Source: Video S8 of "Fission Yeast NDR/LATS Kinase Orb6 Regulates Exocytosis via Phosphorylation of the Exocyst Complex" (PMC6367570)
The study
The authors switch off Orb6 in living Schizosaccharomyces pombe and examine cell growth, polarity and membrane trafficking. The orb6-as2 allele makes the kinase sensitive to the drug 3-BrB-PP1. Sec3 and Sec5 are subunits of the exocyst, a complex that docks secretory vesicles at the plasma membrane.

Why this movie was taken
Serine 201 of Sec3 and/or serine 50 of Sec5 were replaced by aspartate (D) or glutamate (E), intended to mimic constant phosphorylation. All cells carry orb6-as2 and mCherry-Bgs4, a cell-wall (beta-glucan) synthase subunit in membranes, used to mark sites of active growth. Six labelled panels: top row sec3-S201D, sec5-S50D, double D mutant; bottom row sec3-S201E, sec5-S50E, double E mutant. Greyscale is inverted (darker = more mCherry). Maximum projections of 11 sections, 0.7 µm apart; one frame per 4 min, about 180 min in total. The drug is added 30 min after time zero; a '+ 3-BrB-PP1' label marks treatment. No scale bar is visible.

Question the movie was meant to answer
How do mCherry-Bgs4 distribution and cell growth compare before and after drug addition, and does this depend on the mutation?

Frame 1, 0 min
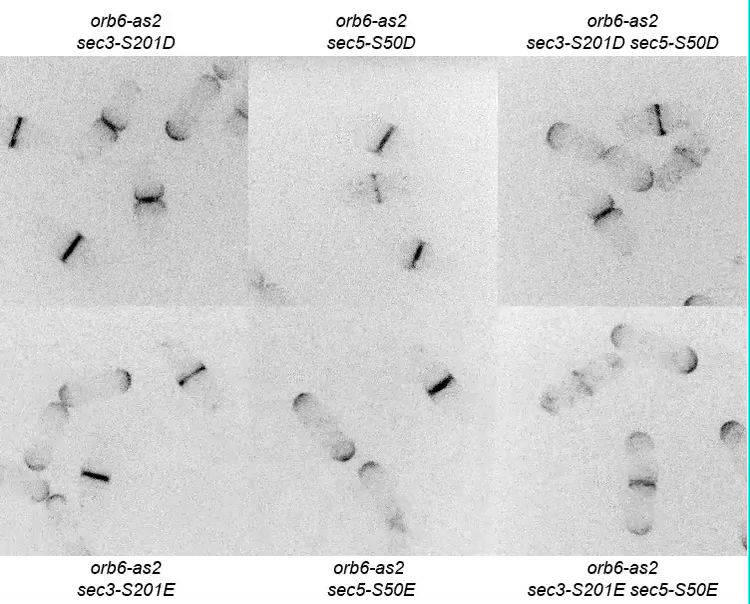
Fission yeast cells build wall only where secretory vesicles deliver synthases such as Bgs4: at the cell tips during interphase elongation, then at the division site, where Bgs4 helps make the septum. The vesicles travel on actin cables and are tethered to the plasma membrane by the exocyst, which includes Sec3 and Sec5. Other work shows that Orb6 keeps growth polarized, partly by restraining Cdc42 activation to the tips (PMC5011436). The mutated serines are presumably Orb6 targets, so the experiment asks whether acidic stand-ins for phosphate keep Bgs4 delivery and growth going once the kinase is blocked.

Here the drug is absent and Orb6 should be active. The cells are at mixed cell-cycle stages, and Bgs4 is correctly polarized in every strain. Interphase cells carry it as caps, sometimes at both tips, as in sec5-S50E and double E. Dividing cells concentrate it in dense septal bars, and one sec3-S201D pair has rounded new ends flanking the septum, so its daughters are probably separating. Two double E cells carry Bgs4 at midcell and tips together. One has patchy signal around midcell and is probably entering septation; the other has a solid band with a cap at each end, and could equally be finishing, with Bgs4 already returning to the old ends. The mutations therefore do not prevent Bgs4 targeting, although sec5-S50D shows mainly division sites, leaving its tip growth still to be judged. A single frame cannot give growth rates.

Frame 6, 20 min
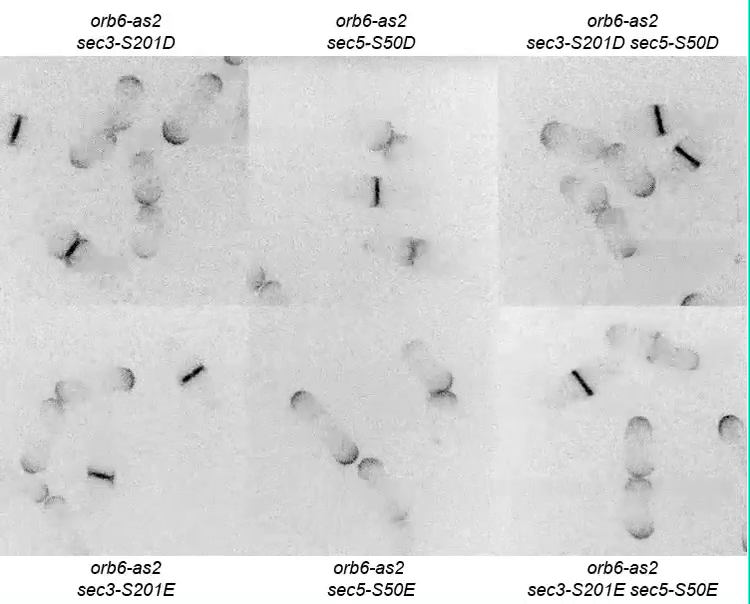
Before the drug, the mutant cells run the normal Bgs4 cycle between tips and septum, so the acidic exocyst subunits can still support its redirection. In double D and double E, cells with patchy midcell Bgs4 build dense septal bars within about 8 to 12 min, and at 20 min another double E cell dims its tips as midcell signal appears. Elsewhere septa split while they still hold plenty of Bgs4: in sec3-S201D, double D and sec5-S50E a dense bar opens into two rounded new ends within about 4 to 8 min. Turgor probably rounds the new ends once glucanases digest the primary septum. Bgs4 then returns to the daughters' old ends, clearly in sec3-S201D and double D and beginning in sec5-S50E, matching the old-end-first growth known in this yeast. In other work, the septation network lowers Orb6 activity during division (PMC3224761), so Orb6 is probably regaining influence here.

The double E cell with the septal band also splits, by about 4 to 8 min, and its daughters strengthen their old-end caps and extend: the pair lengthens by about 6% from 8 to 20 min, so labelled tips are growing tips. Sec5-S50D also completes and splits septa, but its tip growth remains poorly sampled.

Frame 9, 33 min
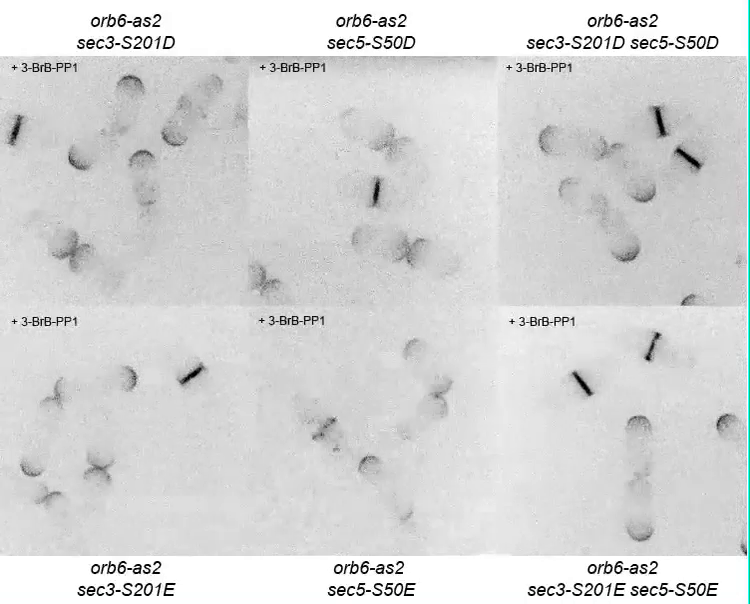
Bgs4 keeps cycling between growing ends and division sites as the drug arrives, so these first few minutes show no clear loss of polarity. Most changes began beforehand. Sec3-S201D and sec3-S201E each split a septum, which opens into two rounded new ends, while other sec3-S201D and double D daughters shift Bgs4 to their old ends as the new ends fade. Sec5-S50D daughters also gain faint old-end caps, so this strain can now be seen to restart polarized delivery.

Under the drug label, a sec5-S50E cell empties both tips, scatters Bgs4 in patches around midcell, then gathers it into a band. A sec3-S201D cell begins a similar move, and the double E medial band, begun before the drug, condenses into a dense bar. This is probably ordinary cytokinetic redirection to the actomyosin ring: the septation network normally suppresses Orb6 then, so septum building should need it little. The informative test is whether interphase old-end caps last.

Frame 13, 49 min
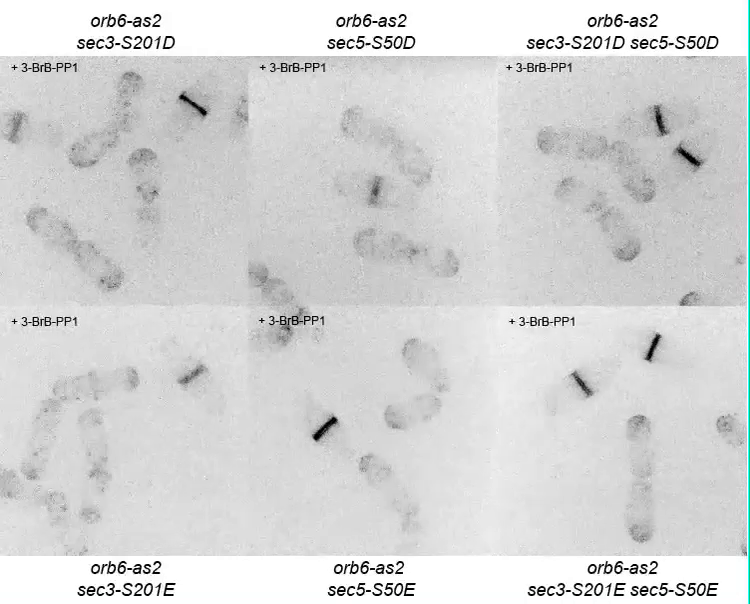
Interphase cells are now losing tight confinement of Bgs4 to their tips, about 19 minutes into Orb6 inhibition. In sec3-S201D and double D, crisp old-end caps hold to about 41 min, then dim and break up as patchy Bgs4 appears along the cell sides. Newly separated sec3-S201D daughters move Bgs4 from new to old ends but regain only weak, mottled caps. Sec3-S201E and sec5-S50E caps already weaken from about 37 min, although one sec3-S201E cell is also gathering Bgs4 at midcell, so entry into division may empty its tips. Double E tips hold longest, yet their enrichment over the sides falls from more than fourfold to between two- and threefold. That is not clear protection: the study reports near-complete tip loss within 12 to 15 min in Orb6-inhibited cells with an unmutated exocyst, and in its companion movie some tips there also fade piecemeal, so at most the mutants delay the loss. Bleaching alone would not add side signal; probably endocytosis keeps removing Bgs4 while tip-directed exocytosis falters, since blocking endocytosis with latrunculin A keeps Bgs4 at tips in this study's other cells. Spreading Cdc42 activity could contribute.

Septum building resists the drug: a sec3-S201D cell empties its tip and forms a dense bar by about 41 min, and the sec5-S50E band condenses. This fits cytokinesis needing Orb6 little. Older septa in sec3-S201D, sec5-S50D and sec3-S201E lose Bgs4, but unlike septa before the drug they do not open into rounded ends as they fade, so separation may already be lagging.

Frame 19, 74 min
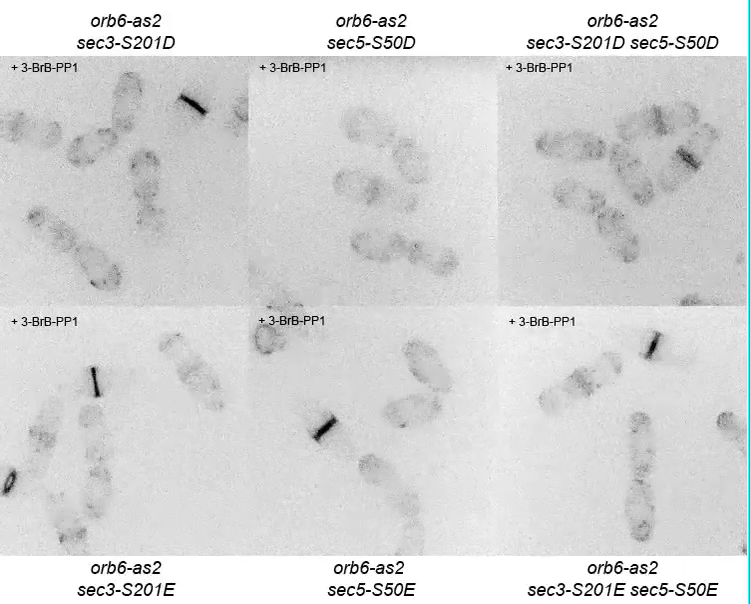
Orb6-inhibited cells now place Bgs4 diffusely during interphase, yet still focus it for division. In double D and double E, the caps still visible at 49 min have broken into weaker patches at tips and sides; in one double E pair the tips now exceed the sides less than twofold. Sec5-S50E cells have lost most cap contrast and are faintly outlined. Growth stalls with the caps: that double E pair lengthened by about 6% between 12 and 33 min, but gains only 1 to 2% from 41 to 74 min. One sec3-S201D daughter looks broader, suggesting that the remaining wall insertion is spread around the cortex, probably through poorly targeted exocytosis or wider Cdc42 activation.

One sec3-S201E cell empties its tips by about 57 min as Bgs4 gathers at midcell, then forms a dense septal bar by 65 min, close to the pre-drug pace. A neighbour at the edge of the field shows a ring with an open centre at 61 min that narrows by 74 min, and two others start patchy medial bands from about 70 min. Contractile ring cues can therefore still recruit Bgs4 without Orb6.

Older septa fade in sec3-S201E, sec5-S50D and both doubles, but the released Bgs4 spreads around the division site and cortex, with only weak signal at old ends, and none of these pairs has yet opened into rounded new ends. Tip targeting thus fails both ways: established caps are not maintained, and daughters do not rebuild them.

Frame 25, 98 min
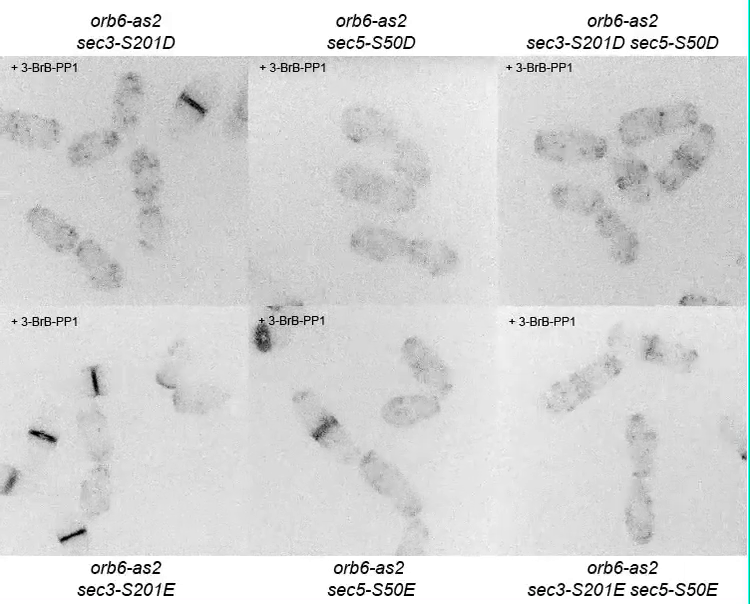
Septum building still runs through with Orb6 inhibited, but cell separation lags and Bgs4 fails to rebuild tight tip caps afterwards. Two sec3-S201E cells condense patchy midcell Bgs4 into thin lines by 82 min and dense septa by about 90 to 98 min. A sec5-S50E cell whose division plane faces the viewer shows why this works: its Bgs4 ring strengthens, then fills inward into a disc, as expected when septum synthesis follows a closing actomyosin ring. That ring probably provides the landmark interphase tips now lack.

Older septa in sec5-S50E and both doubles lose Bgs4, which spreads around the division site and cortex. In double E, the septum built early in the movie held Bgs4 for about 50 min before half of it left, yet the daughters remain joined as one straight rod without a clear waist; sec5-S50D and double D pairs behave alike. Other work likewise finds separation defects when Orb6 is inhibited (PMC5011436) and multiple septa when Sec3 is missing (PMC3386988), so delivery of septum-digesting enzymes is probably slow. One sec3-S201E pair does hinge apart from about 86 min, and Bgs4 gathers in a crescent near one daughter's division-site end instead of clearly returning to its old end.

Sec5-S50D and some double D cells look broader and mottled, with little elongation, consistent with dispersed growth. The acidic substitutions, even combined, have not kept tight caps; Orb6-inhibited cells with an unmutated exocyst in the companion movie look much the same, though a small benefit cannot be excluded.

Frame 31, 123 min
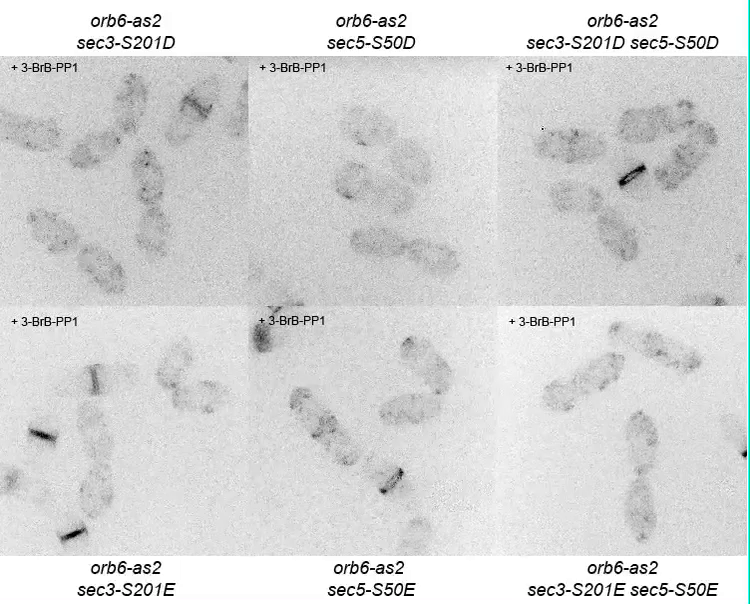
Bgs4 still assembles into new division rings nearly an hour and a half into Orb6 inhibition. A double D cell gathers patchy midcell Bgs4 into a line by 106 min and a dense structure soon after. Its paler centre suggests a tilted ring with the septum not yet closed. In sec5-S50E, spots on opposite sides of midcell appear at 106 min but become a strong ring only by 123 min, so the pace varies.

Older septa are finishing slowly. A sec3-S201D septum that was dense by 45 min has lost half its Bgs4 to the adjoining cortex by about 112 min, with no waist. Sec5-S50D daughters only now round apart, at about 119 to 123 min, some 40 min after Bgs4 had left their septum. Before the drug, splitting came while the septum was still bright. Separation therefore proceeds without Orb6 but probably late. Most daughters stay mottled and barely elongate.

Sec5-S50E gives partial exceptions. One daughter holds a small old-end cap from about 110 min, and the cell with the fading older septum regains signal at one old end, about twice that of its sides at 115 to 119 min, approaching its pre-drug contrast. It does not visibly lengthen there, so Bgs4 at a tip is not enough to show growth has resumed. The sec3-S201E crescent has dispersed, so it was transient.

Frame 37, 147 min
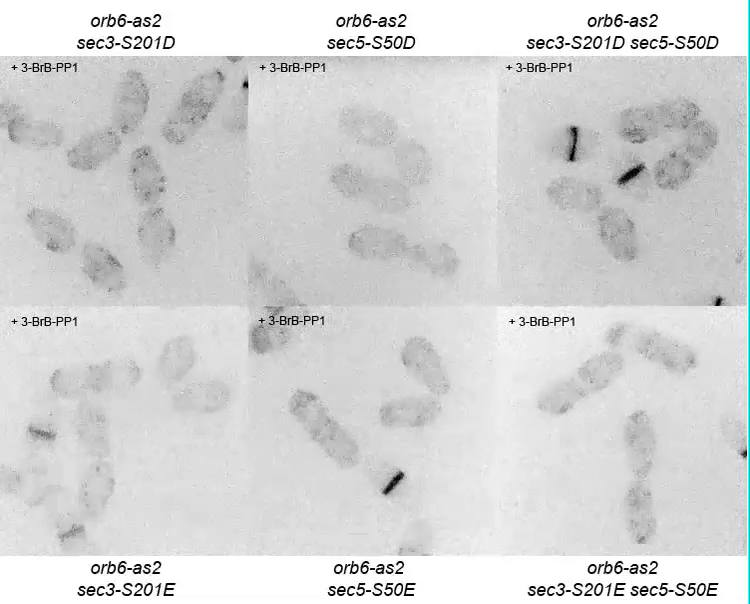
Nearly two hours into Orb6 inhibition, cells still carry Bgs4 through the division cycle. One double D cell gathers patchy midcell Bgs4 from about 123 min, draws it into a line by 139 min and has a dense septal bar by 143 to 147 min, somewhat slower than the 8 to 16 min seen before the drug. The double D and sec5-S50E rings with paler centres fill into solid bars, supporting inward septum synthesis behind a closing ring.

The later steps also continue, late. One sec3-S201E septum has emptied by about 143 min and two others are down to less than half their peak signal, while the last Bgs4 leaves the sec3-S201D septum without a visible waist. Two double D pairs and a double E pair now develop waists and rounded facing ends, between about 131 and 147 min, long after their septa had lost most Bgs4.

The released synthase again becomes mottled over the cortex instead of rebuilding strong old-end caps. Weak patches do reappear at both old ends of the emptied sec3-S201E pair from about 135 min, and at one sec5-S50D tip, but without clear elongation. Several sec3-S201D daughters look broad and lemon-shaped, probably because wall insertion is dispersed.

The sec5-S50E tip signals fade into their surroundings: the cap on one daughter spreads onto the tip's shoulder, and the old end of the previously dividing cell is down to the level of its sides by 147 min. They look more like wandering patches, perhaps of unstable Cdc42 activity, than sustained polarity. The double E pair that separated before the drug shows little lengthening.

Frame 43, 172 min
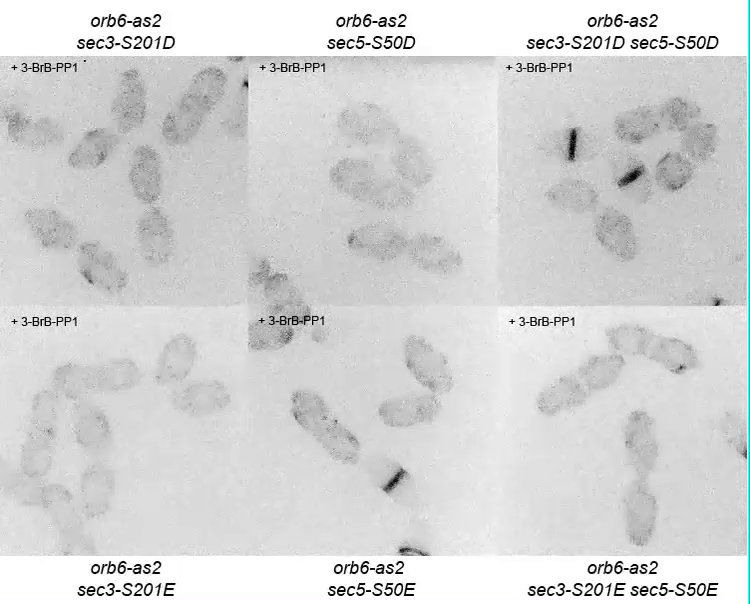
Cells are finishing the divisions they began under the drug and still starting new ones, about 140 minutes into Orb6 inhibition. The last two sec3-S201E septa fade out by about 164 min, leaving Bgs4 as a faint, even outline. Two pairs whose septa had emptied earlier now begin to separate: the older sec5-S50E pair notches at about 160 to 164 min and the second double E pair rounds apart from about 164 min, each roughly an hour or more after half of the Bgs4 had left the septum. The younger sec5-S50E septum and the older double D septum soften slightly by 172 min, losing about a sixth and a tenth of their peak signal, as signal appears in the flanking cortex. Both have held dense Bgs4 for roughly 50 minutes or more. Late septation and septum opening are therefore probably slowed. At the edge of the sec5-S50E field, another curved, ring-like structure forms by about 151 to 160 min, probably a new division ring.

Interphase polarity does not recover. Bgs4 forms patches instead: in one sec3-S201D cell they shift repeatedly, ending as a crescent along one side, while a double D daughter keeps a crescent beside its division site until about 168 min and a double E daughter builds a patch on the shoulder of its tip from about 155 min. This fits unstable Cdc42 zones wandering over the cortex, as reported when Orb6 is lost, though Cdc42 is not imaged. Daughters stay broad and mottled with little elongation, whether D or E, single or double.

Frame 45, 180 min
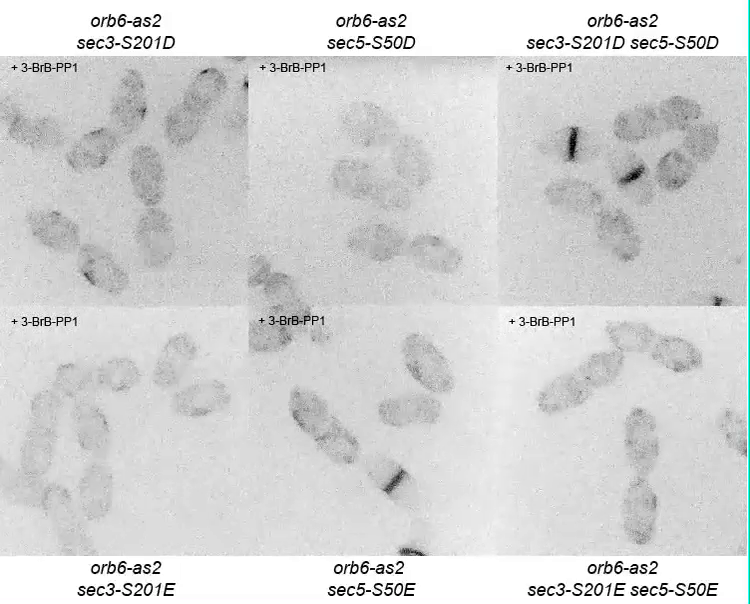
Bgs4 still does not settle into growing tip caps about 150 minutes into Orb6 inhibition; it sits in patches that come and go. The double E patch at the shoulder of a tip weakens by 176 min but is still present at 180 min, while a sec5-S50D tip patch fades by 180 min as a crescent appears on its sister cell. New patches appear by 180 min at one sec3-S201D tip and on another sec3-S201D cell's side, and the crescent beside a third persists. This again fits wandering Cdc42 zones, although Cdc42 is not imaged.

Cell separation continues. A sec5-S50E pair and a sec3-S201E pair develop clearer waists and rounder facing ends, probably as turgor bulges the new walls after septum digestion. The two double D septa still hold dense Bgs4, the older one having lost only about a seventh of its peak. The sec5-S50E septum has lost nearly a third, so Bgs4 has begun to leave it, about an hour after its ring became strong.

Overall, none of the six acidic mutants visibly sustains polarized growth without Orb6, whereas division continues, with late separation. The double E pair followed throughout gains only about 7% in length over the whole drug period, after about 6% in the last 20 min before it. A small or brief rescue cannot be excluded from so few cells.

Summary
Fission yeast cells grow where exocyst-tethered vesicles deliver wall synthases such as Bgs4. Before the drug (0 to 30 min), all six mutants place Bgs4 at division sites. Tip caps are also present in all six, though faint and poorly sampled in sec5-S50D. Septa split while still rich in Bgs4, which returns mainly to the daughters' old ends, and labelled tips extend.

After Orb6 is blocked, caps weaken from about 37 to 45 min and have mostly broken into patches along tips and sides by 74 min, double E last. Interphase cells then lengthen little: one double E pair gained about 6% in the last 20 min before the drug but only about 7% in the next 147 min. Many cells, notably in sec3-S201D, look broader or lemon-shaped by 147 min. Some sec5-S50E tips regain Bgs4 from about 110 min, but they do not visibly elongate and lose contrast by 147 min. Later patches last from minutes to tens of minutes.

Division continues: cells still gather medial Bgs4 and build dense septa throughout, for example between 82 and 147 min. The contractile ring probably supplies a landmark that interphase tips lack. Afterwards Bgs4 spreads over the cortex instead of rebuilding stable old-end caps, and daughters separate late.

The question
Before the drug, Bgs4 cycles between tip caps and septa (0 and 33 min). Afterwards it still builds septa, but in interphase it becomes mottled, and tip growth largely stalls (98, 147 and 180 min). This pattern is shared by D and E, single and double mutants, and resembles Orb6-inhibited cells with an unmutated exocyst in the same study's companion movie. These acidic substitutions therefore do not visibly keep growth polarized without Orb6. Either they mimic phosphate poorly or Orb6 has other necessary targets.

The movie clearly answers the before-and-after comparison of Bgs4, but only partly whether the mutation matters. It has no non-mutant or untreated panel of its own, and each panel holds few cells. Small or early differences, such as the slower cap loss in double E (27 min into treatment its tips still exceed the sides more than twofold), remain unresolved.

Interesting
1. Septum splitting slows down. Before the drug, septa open within about 4 to 8 min while still bright. Under it, Bgs4 stays for 50 to 70 min after a septum forms, and most waists appear only tens of minutes after it leaves: double D septa largely emptied by 98 min open at about 140 to 147 min, a double E one at about 164 min. Unmutated septa in the companion movie also fade without opening, and separation defects are known when Orb6 is inhibited (PMC5011436), so the acidic mutants do not visibly cure this. Glucanase delivery may need Orb6. Fairly confident of the delay, less of the cause, as no septum was followed from start to splitting without drug; image Eng1.

2. Bgs4 patches wander, including the sec3-S201D side crescent (172 to 180 min) and a double E tip patch (155 to 180 min). Unstable Cdc42 zones could steer them. The movement is fairly certain, the cause is not; co-image CRIB and Sec3, with and without Gef1.

3. Medial targeting outlasts tip targeting, suggesting Orb6-independent vesicle capture at the ring. Moderate confidence, since residual Orb6 activity could suffice. Test it by imaging exocyst at both sites across drug doses, and by disrupting the ring.

